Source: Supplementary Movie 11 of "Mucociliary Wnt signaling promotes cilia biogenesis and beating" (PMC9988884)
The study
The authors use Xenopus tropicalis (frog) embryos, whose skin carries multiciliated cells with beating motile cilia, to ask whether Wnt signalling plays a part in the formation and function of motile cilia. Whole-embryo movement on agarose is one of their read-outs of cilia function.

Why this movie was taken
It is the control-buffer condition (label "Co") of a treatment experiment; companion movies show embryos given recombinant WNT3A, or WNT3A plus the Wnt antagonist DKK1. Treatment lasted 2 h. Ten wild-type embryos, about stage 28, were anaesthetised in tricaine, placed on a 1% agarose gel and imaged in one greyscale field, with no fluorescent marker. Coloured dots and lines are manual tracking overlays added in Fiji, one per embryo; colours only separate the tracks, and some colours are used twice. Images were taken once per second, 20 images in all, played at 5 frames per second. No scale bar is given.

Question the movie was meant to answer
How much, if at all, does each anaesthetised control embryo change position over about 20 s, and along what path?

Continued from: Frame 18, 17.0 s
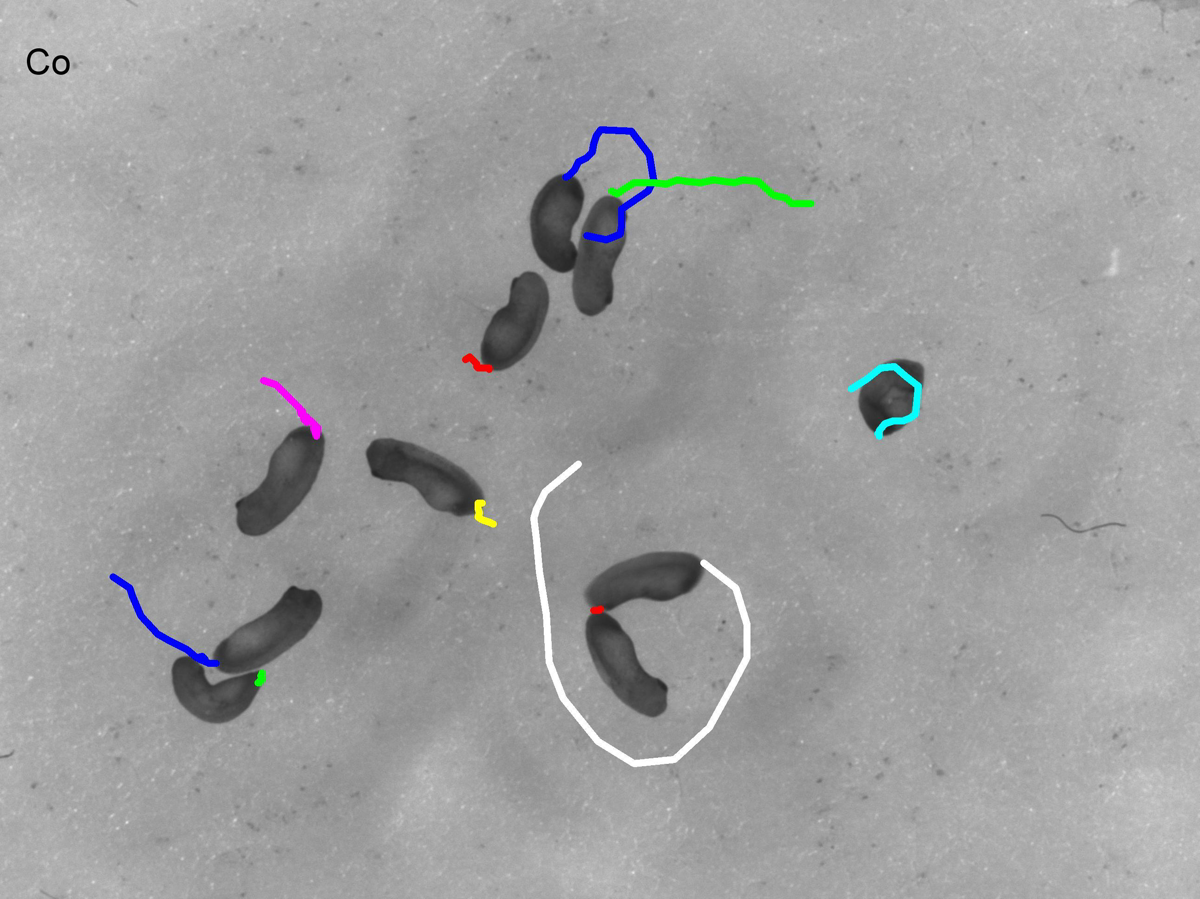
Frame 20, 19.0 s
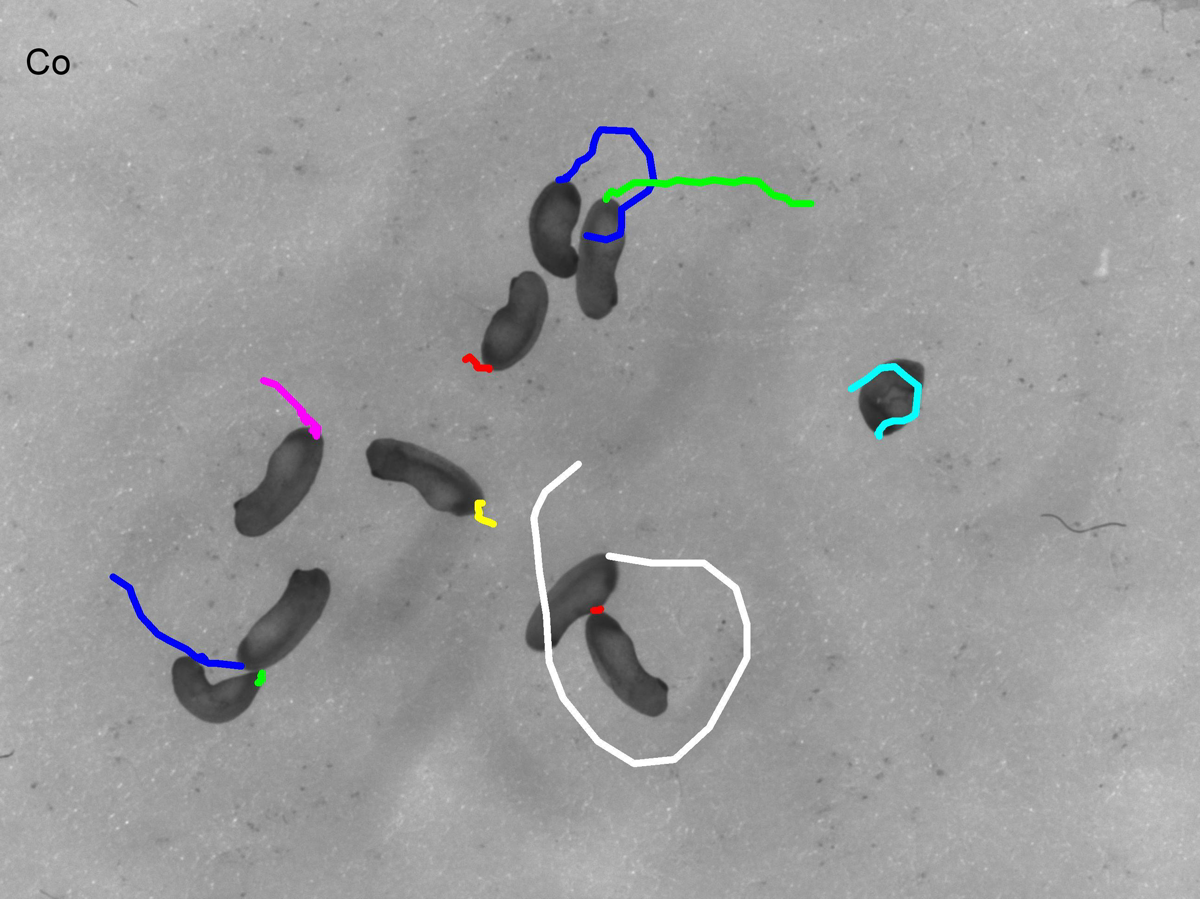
The fastest glider's cilia probably still supply strong thrust at the end of the movie. It covers about 0.4 body length each second as it slides past the stationary neighbour's tail, turning about 30° toward its concave side. The neighbour does not move.

The embryo beside the immobile bent one starts moving again after several nearly still seconds. It advances about 0.2 body length, turns roughly 15°, and its tail slides out of the bent embryo's curve to that embryo's tail end. Such a release fits continuous thrust working against intermittent adhesion, or against the hold of the bent neighbour, better than lost beating, although thrust could also have varied. The upper pair only creep by about 0.05 body length, perhaps slowed by crowding, and the others hold still.

Over 19 s, these controls range from almost no movement to a looping path of about six body lengths that ends less than one body length from its start. Net displacement alone would therefore underestimate propulsion, while stillness need not mean defective cilia.

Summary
These tailbud frog embryos behave as skin-driven motors. Multiciliated cells in the epidermis probably beat fluid from head to tail, pushing the body head-first over agarose while tricaine stops muscle twitching without affecting cilia dynamics (known from stage 28 Xenopus, PMC7616087). The cilia are not resolved, so their role is inferred from smooth motion of bodies that keep their shape. By 2 s, eight of ten embryos had shifted, in different directions, which argues against a shared current.

The fastest glider turned until it met a stationary neighbour at 2 s, held its heading while passing along that embryo's flank, then resumed the same turn, circled the neighbour by 17 s and was still moving at 19 s. The uppermost embryo turned strongly until about 9 s, when its head met its partner, then crept beside that partner, which kept gliding head-first. A strongly bent embryo pivoted at about 30° per second until about 9 s, slowed abruptly and was still by about 12 s. The embryo touching the other, nearly immobile bent one slowed almost to rest, then restarted between 17 and 19 s. The central embryos slowed smoothly and stopped by about 8-9 s. Body form, contact and probably adhesion therefore shape how thrust becomes movement.

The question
Control embryos move, but very unequally. Measured at the tail, the fastest travels about six body lengths in a loop, ending 0.8 body length from its start. The upper pair travel roughly two to two and a half body lengths, one along an arc and the other nearly straight before curving. The embryo passing the immobile bent one covers about 1.4, and the bent pivoter turns about 300° almost in place. The leftmost uncrowded embryo covers about 0.6, the two central ones about 0.2-0.3, and two barely move.

Frames at 0, 8, 14 and 19 s show this clearly in relative terms. Without a scale bar, absolute speed is missing. Tail tracking mixes rotation with gliding, and the movie alone cannot reveal any WNT3A effect.

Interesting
First, every embryo that turns appreciably does so toward its cement-gland (belly) side, clockwise or anticlockwise according to how it lies. That side is also the inside of its curve, so curvature and a difference in ciliary thrust between back and belly cannot be separated here. Some nearly straight embryos in a companion control movie also turn toward the gland side, so strong curvature is not required. I am confident of the direction, less so of the cause. Mapping ciliary flow along back and belly in straight and curved embryos would help, and flipping each embryo should reverse its turn.

Second, some embryos stall and restart without changing shape, notably the leftmost uncrowded one (13–17 s) and the one beside the immobile bent embryo (17–19 s), while several others slow smoothly to rest in the first 5–12 s. This could be stick-slip or growing drag from mucus, cement-gland adhesion or neighbour contact under steady beating, or thrust could fluctuate. My confidence is low to moderate. High-speed imaging of cilia and bead flow during a stall, and removing the cement gland, would test it.

Third, motility varies greatly among wild-type embryos given the same treatment. Differences in thrust, posture or adhesion could cause this. The variation is clear, but its cause is not. Measuring ciliary flow on each embryo, then repeatedly repositioning and retracking it, would show whether speed is a stable property of the embryo.

